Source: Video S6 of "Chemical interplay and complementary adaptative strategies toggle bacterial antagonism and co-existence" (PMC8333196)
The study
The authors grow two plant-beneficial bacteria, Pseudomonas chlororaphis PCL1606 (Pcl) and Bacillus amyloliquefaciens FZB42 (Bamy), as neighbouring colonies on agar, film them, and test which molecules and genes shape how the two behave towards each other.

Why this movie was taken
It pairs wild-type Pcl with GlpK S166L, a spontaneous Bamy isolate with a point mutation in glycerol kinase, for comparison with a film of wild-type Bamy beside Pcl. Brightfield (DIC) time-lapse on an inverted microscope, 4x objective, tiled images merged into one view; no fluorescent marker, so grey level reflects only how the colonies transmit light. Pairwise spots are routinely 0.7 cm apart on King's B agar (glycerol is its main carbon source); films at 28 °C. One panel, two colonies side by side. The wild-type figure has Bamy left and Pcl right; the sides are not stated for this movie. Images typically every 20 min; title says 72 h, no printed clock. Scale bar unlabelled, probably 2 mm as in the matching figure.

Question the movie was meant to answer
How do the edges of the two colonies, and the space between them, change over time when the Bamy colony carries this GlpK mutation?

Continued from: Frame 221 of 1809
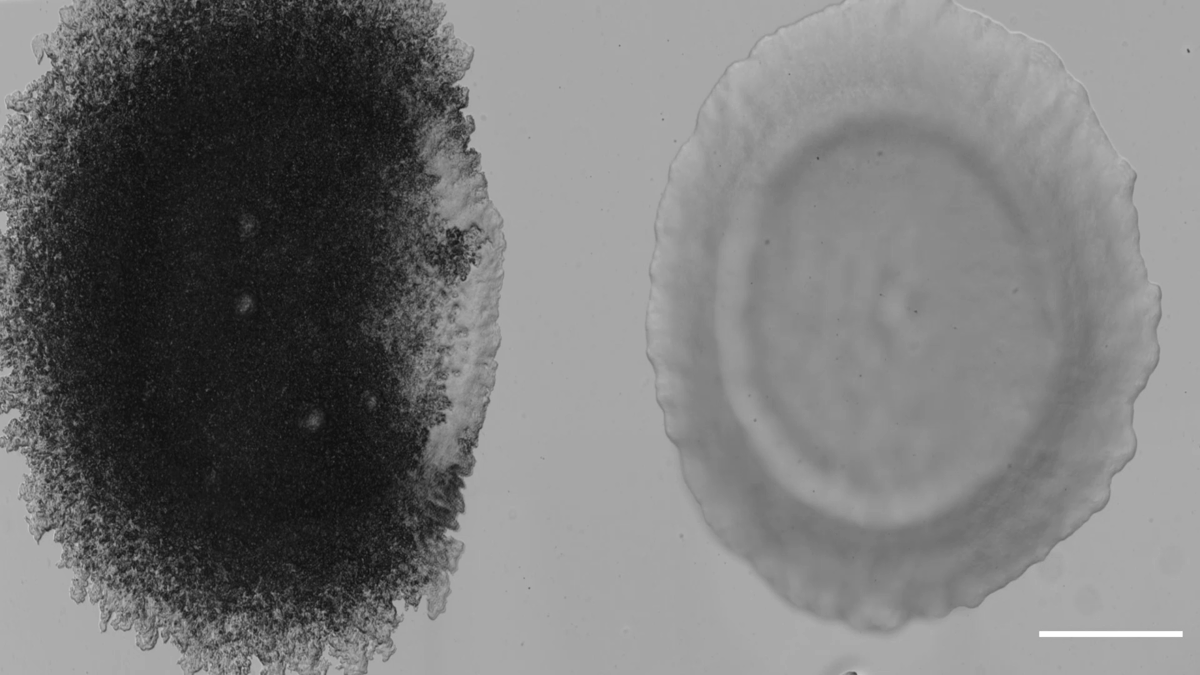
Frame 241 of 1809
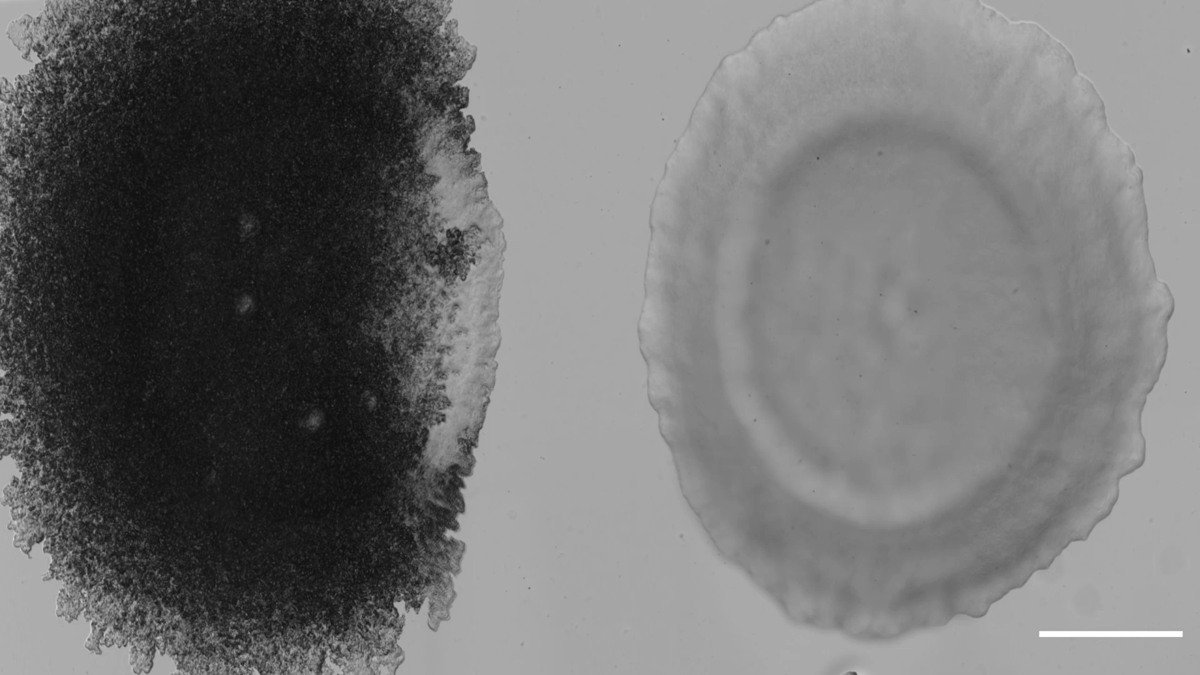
GlpK S166L keeps building biomass outside the strip facing Pcl, and that strip begins to lose texture as well as stay arrested. Over roughly 50 minutes, if 72 h is spread evenly, its far-side lobes advance about 0.2–0.3 mm. Dense growth follows into the fringe at a similar pace, leaving fewer pale gaps between chain bundles, so thickening is keeping up with spreading. The flanks beside the strip move much less.

The Pcl-facing margin and the rim clump hold their place, and the dense-to-pale boundary hardly shifts. The ropy folds just inside the margin smooth out, however, and several small clumps there fade. Flattening of the chain bundles or early loss of cells could both do this, so arrest alone may not describe the outermost cells, though the lawn as a whole is not retreating. The mutation's part in this cannot be judged without the wild-type film.

Pcl's apron extends a little over 0.1 mm on its outer margins and about 0.07 mm toward the mutant, while the old thick rim stays put. *Bacillus* products or shared nutrient depletion still restrain it only mildly, and Pcl alone narrows the gap to about 2 mm.

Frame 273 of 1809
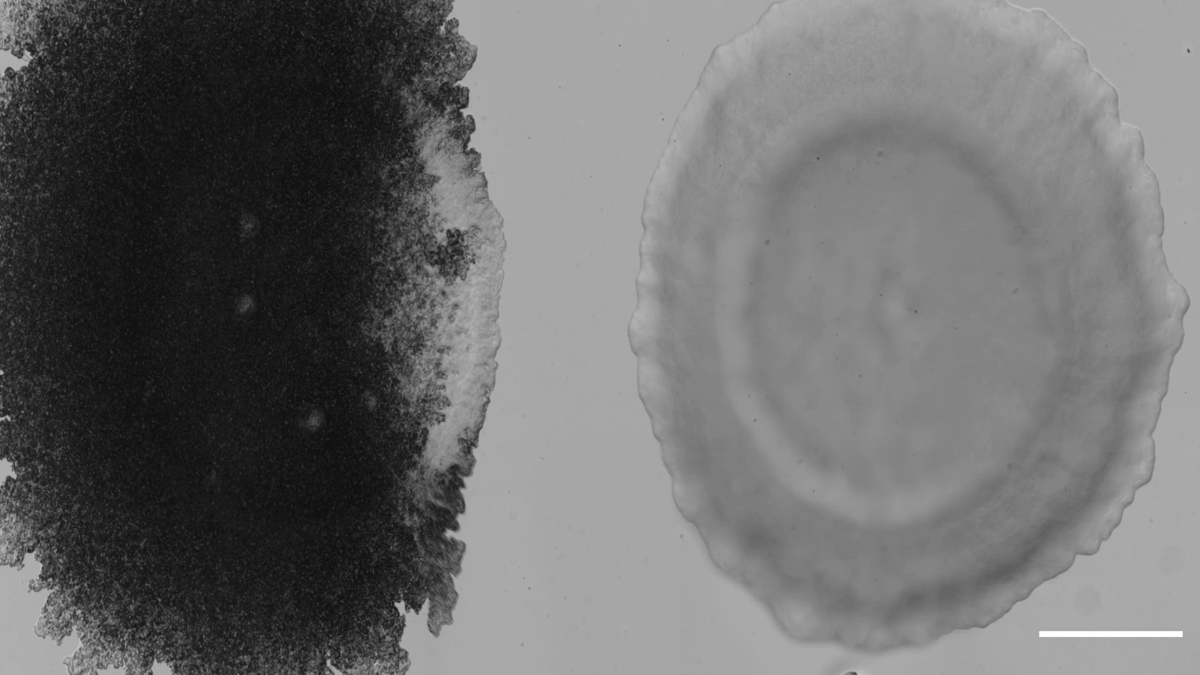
Both colonies are still growing, but the side of GlpK S166L nearest Pcl starts to thin. Over roughly 75 minutes, if 72 h is spread evenly, the mutant's visible far-side lobes advance only about 0.2–0.3 mm, somewhat slower than before, while dense growth fills much of the pale fringe behind them. Chains at the rim probably still elongate onto fresh agar, but local nutrient depletion may be starting to slow them.

The Pcl-facing margin does not move. Behind it, the dense growth stops gaining ground and pales slightly along its outer border, while the rim clump loses some of its darkest material. The changes are small, but they run opposite to the earlier slow accumulation, so arrest seems to be giving way to loss. Lysis by Pcl antimicrobials or loosening of the chain mesh could cause it.

Pcl's apron extends about 0.15–0.2 mm on its far side and lower end and about 0.1 mm toward the mutant, so restraint stays mild. The old thick rim fades into its surroundings, probably because the apron is thickening and evening out the mound. Pcl alone narrows the gap to about 1.9 mm, with no sign that the mutant's arrested edge is pushed back as it nears.

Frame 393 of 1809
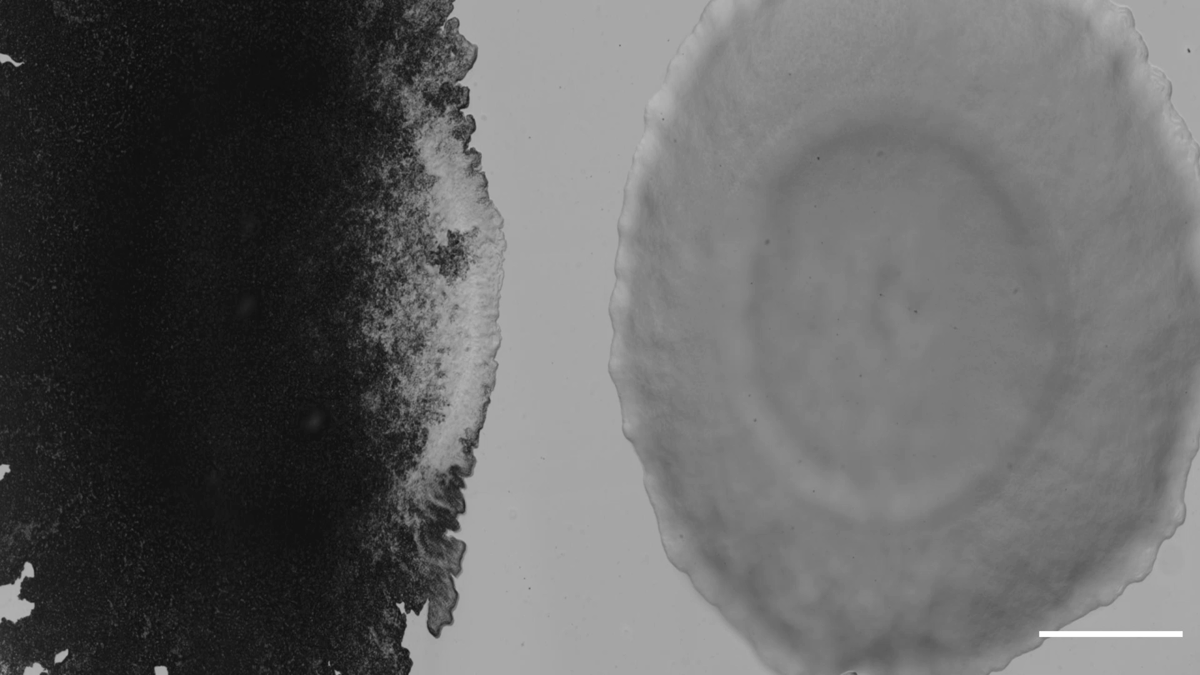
GlpK S166L passes from expansion into near-arrest all round. Over nearly 5 hours, if 72 h is spread evenly, dense growth fills its far-side fringe during roughly the first half. The few rim notches still in view then barely close. Because this happens far from Pcl, the colony probably limits itself through nutrient depletion or entry into stationary phase, though much of that edge is out of view.

The facing margin holds position, but the dense body behind it gradually becomes mottled and more translucent, so the pale sector widens inward by about 0.2 mm. The rim clump keeps its place but loses about a third of its dark area. Thinning now clearly accompanies stalled growth. Cells there may be lysing under Pcl products, but matrix loss or altered light scattering is also possible.

Pcl advances about 0.5 mm on its visible outer margins but only 0.3–0.35 mm toward the mutant, so its restraint persists. Its old rim fades further as the colony evens out, and the gap narrows to about 1.5 mm.

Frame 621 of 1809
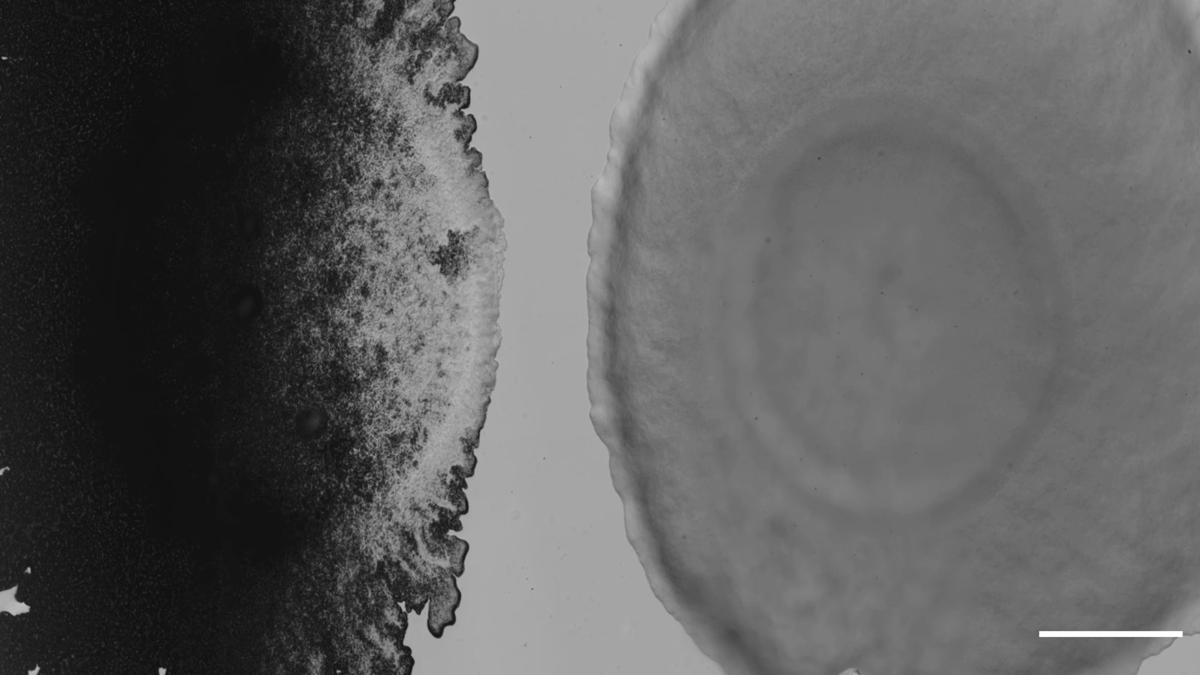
GlpK S166L keeps losing density from the Pcl-facing side inward, and the loss becomes its main visible change. Over about 9 hours, if 72 h is spread evenly, the translucent zone deepens steadily by roughly 0.9 mm and reaches into the flanks. It forms a mottled arc around the side nearest Pcl, with dense islands left behind. That arc fits a diffusible agent from Pcl, probably antimicrobials, causing patchy lysis; autolysis of starved cells or matrix breakdown remain alternatives. Simple growth arrest cannot explain it, because material that was already dense clears. The margin stays in place, so the mutant thins without retreating. The rim clump shrinks to roughly half its dark area but leaves a core, while far-side notches close a little.

Pcl's restraint strengthens: its facing edge creeps only about 0.3 mm, slower than before, while its visible outer margin gains up to about 1 mm. Stronger shading behind the flattening facing rim suggests a steeper edge, perhaps because cells pile up where spreading is checked by *Bacillus* products or nutrient depletion. The gap falls to about 1.2 mm, so the thinning precedes contact.

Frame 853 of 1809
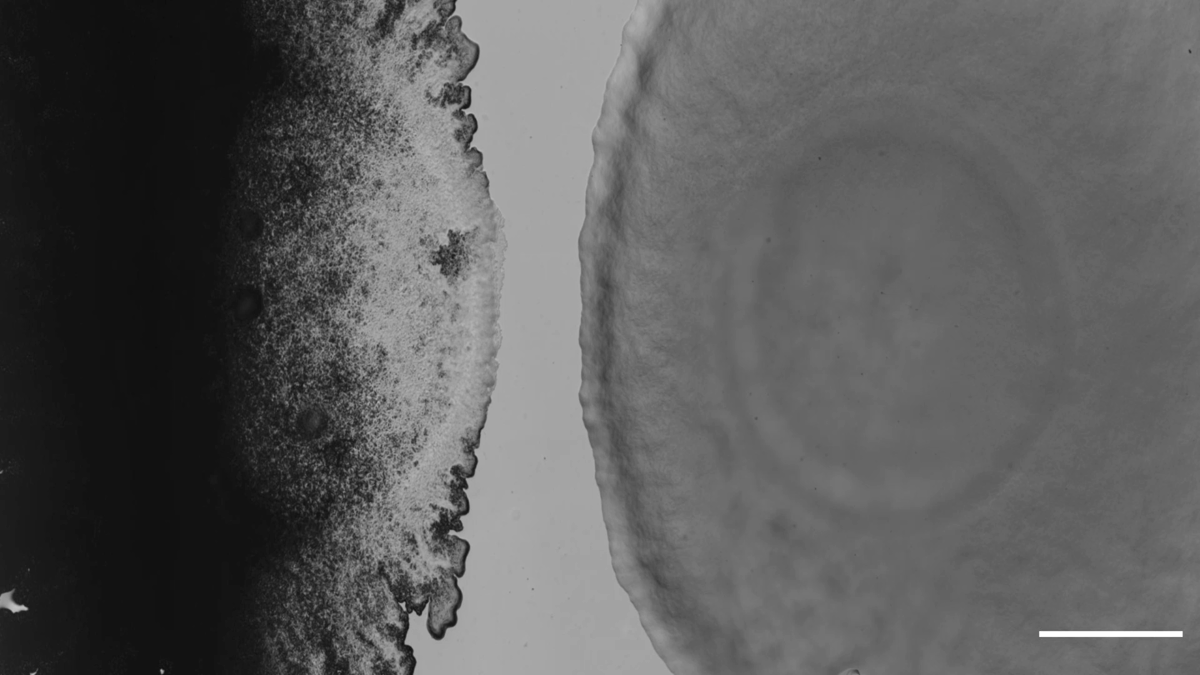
Both facing edges are now nearly locked before contact, while GlpK S166L separates into a thinning side and a dense body. Over about 9 hours, if 72 h is spread evenly, its translucent zone reaches roughly another 0.5–0.6 mm inward, less than before and slowing throughout. The gradual dense-to-pale transition becomes a sharper, straighter front, while dense islands behind it keep fading. Patchy lysis by Pcl antimicrobials remains likely, with autolysis or matrix loss possible; the slowing front may mark where doses fall toward what the cells tolerate. Beyond it, the body becomes more opaque and distant notches shrink, so cells there are probably still accumulating, though spores could also add opacity. The facing margin and the remaining core of the rim clump stay put.

Pcl's facing edge creeps only about 0.1 mm, mostly early, whereas its visible flanks gain about 0.3–0.5 mm. Its facing rim flattens into a broader, ruffled ridge, consistent with cells piling up where *Bacillus* products or nutrient depletion check spreading. A gap of about 1.1 mm persists.

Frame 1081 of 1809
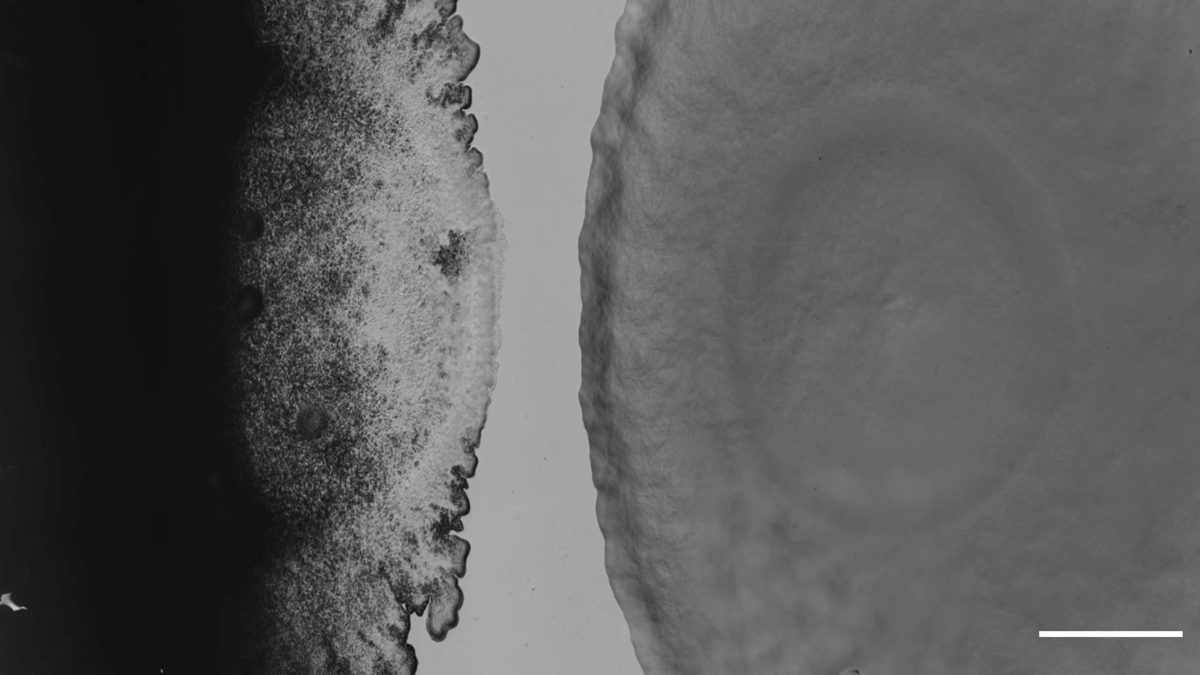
The antagonism settles into a standoff without contact. Over about 9 hours, if 72 h is spread evenly, the facing edges of GlpK S166L and Pcl do not measurably move, and a gap of about 1.1 mm remains. The mutant's thinning front creeps another 0.1–0.3 mm inward, mostly in the first half, and then stops. Islands behind it and both flanks still pale slightly, so clearing is running down rather than reversing. Pcl's agent may be used up or too dilute there, or the surviving cells may be tolerant. Whether S166L sets this limit needs the wild-type comparison. The last distant notch narrows.

Pcl still spreads away from the mutant, its lower flank gaining about 0.3 mm, so its block remains local. Its facing ridge deepens into stronger ruffles. Over about two hours early in the interval, the blurred mottling at its centre gives way to fine surface relief, followed by a small crease, while the nearby margin hardly changes. Such an abrupt, central change suggests that the wet surface film collapsed and exposed a matrix-bound, wrinkling layer; drying or compression of crowded cells could produce it.

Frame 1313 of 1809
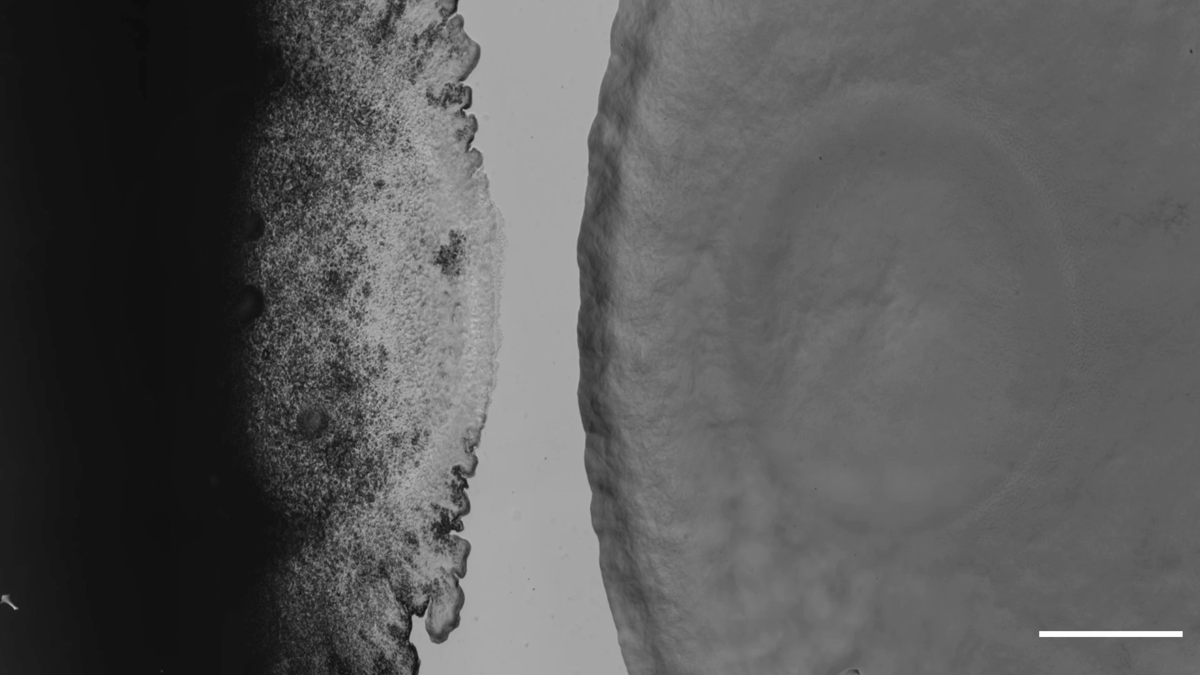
The standoff holds, but GlpK S166L now changes in opposite directions at the two borders of its thinned zone. Over about 9 hours, if 72 h is spread evenly, the dense front edges back toward Pcl by a little under 0.1 mm, islands beyond it stay or become slightly more opaque, and the lower flank darkens again. Net inward clearing has therefore stopped, probably because Pcl's agent has weakened there or the remaining cells tolerate it. The added opacity could come from regrowth, matrix or spores, so recovery of living cells is not proven. Nearest Pcl, the margin keeps its position but its thick, toothed outline fades to a thinner, granular border and the rim clump loses more of its area, so material is still being lost where exposure should be highest. The last distant notch keeps shrinking.

Pcl's facing edge is almost fixed, leaving a gap of just over 1 mm, while its lower flank still gains about 0.2 mm. Local restraint by *Bacillus* products or depleted nutrients thus persists. Its ruffles broaden into a smoother, more strongly shaded ridge, consistent with a steeper edge where cells or matrix accumulate without spreading, though drying could also reshape it.

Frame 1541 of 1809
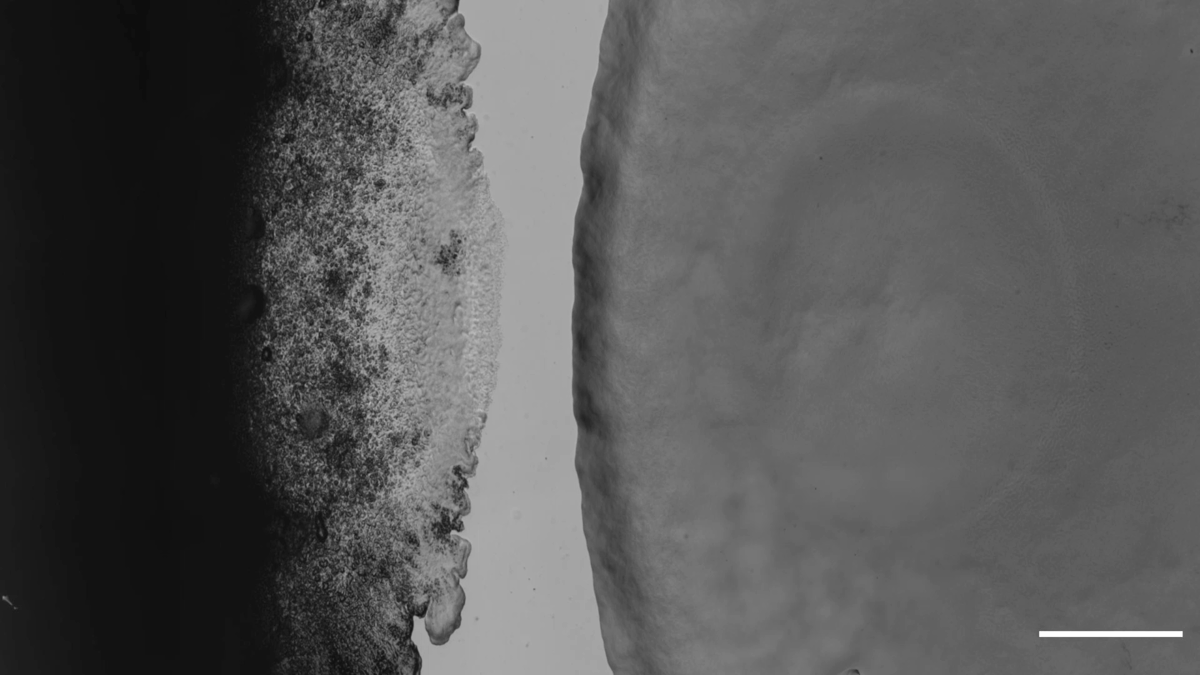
The standoff continues, while GlpK S166L keeps rebuilding opacity in the inner part of its thinned zone. Over about 9 hours, if 72 h is spread evenly, dense islands ahead of the front darken and begin to join. The flanks at both ends fill in more clearly, and the front itself edges another 0.1 mm or less toward Pcl. Re-thickening within an already cleared lattice suggests that survivors or tolerant cells are growing as Pcl's agent weakens, although matrix or spores could scatter light the same way. Nearest Pcl, the margin stays put and pale while its outline and the toothed lobes of the lower flank go on fading. Loss at the rim and regained opacity farther in thus run side by side, graded with distance from Pcl.

Pcl's facing edge creeps just under 0.1 mm, against about 0.2 mm at its lower flank, leaving a gap of just under 1 mm. Restraint is therefore strong but not absolute. Its ruffles, mid-colony creases and old rim keep smoothing, probably as cells and matrix even out the mound, though drying or loss of wetness could contribute.

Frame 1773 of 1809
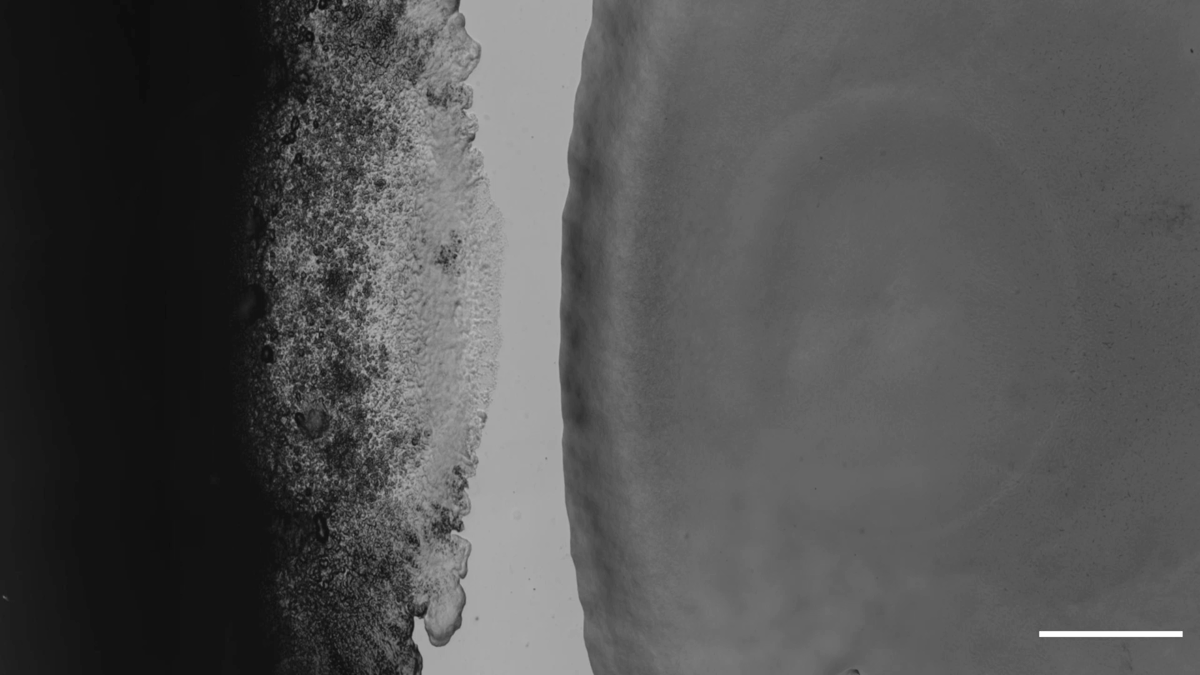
Pcl's restraint is easing slightly, so the standoff now leans toward Pcl without contact. Over about 9 hours, if 72 h is spread evenly, its facing edge advances by 0.15–0.2 mm, about twice the previous interval and a little faster late on. Its margins toward both ends of the gap gain about 0.2–0.25 mm, so spreading is still slowest opposite the mutant. *Bacillus* products may be weakening, or a thickened rim may finally be flowing outward. Pcl's edge notches smooth out and a broad shaded band develops behind them, which fits cells and matrix spreading, though drying could also reshape the surface.

GlpK S166L neither advances nor retreats at its margin, and Pcl alone narrows the gap to just under 0.8 mm. In the mutant's thinned zone, inner islands and the flanks become modestly more opaque, while the strip nearest Pcl stays pale, a faint core of the rim clump persists, and the lower rim's lobes keep fading slowly. Regrowth by tolerant cells remains plausible away from Pcl, but matrix or spores could produce the same opacity. Pcl's closer approach has not restarted inward clearing.

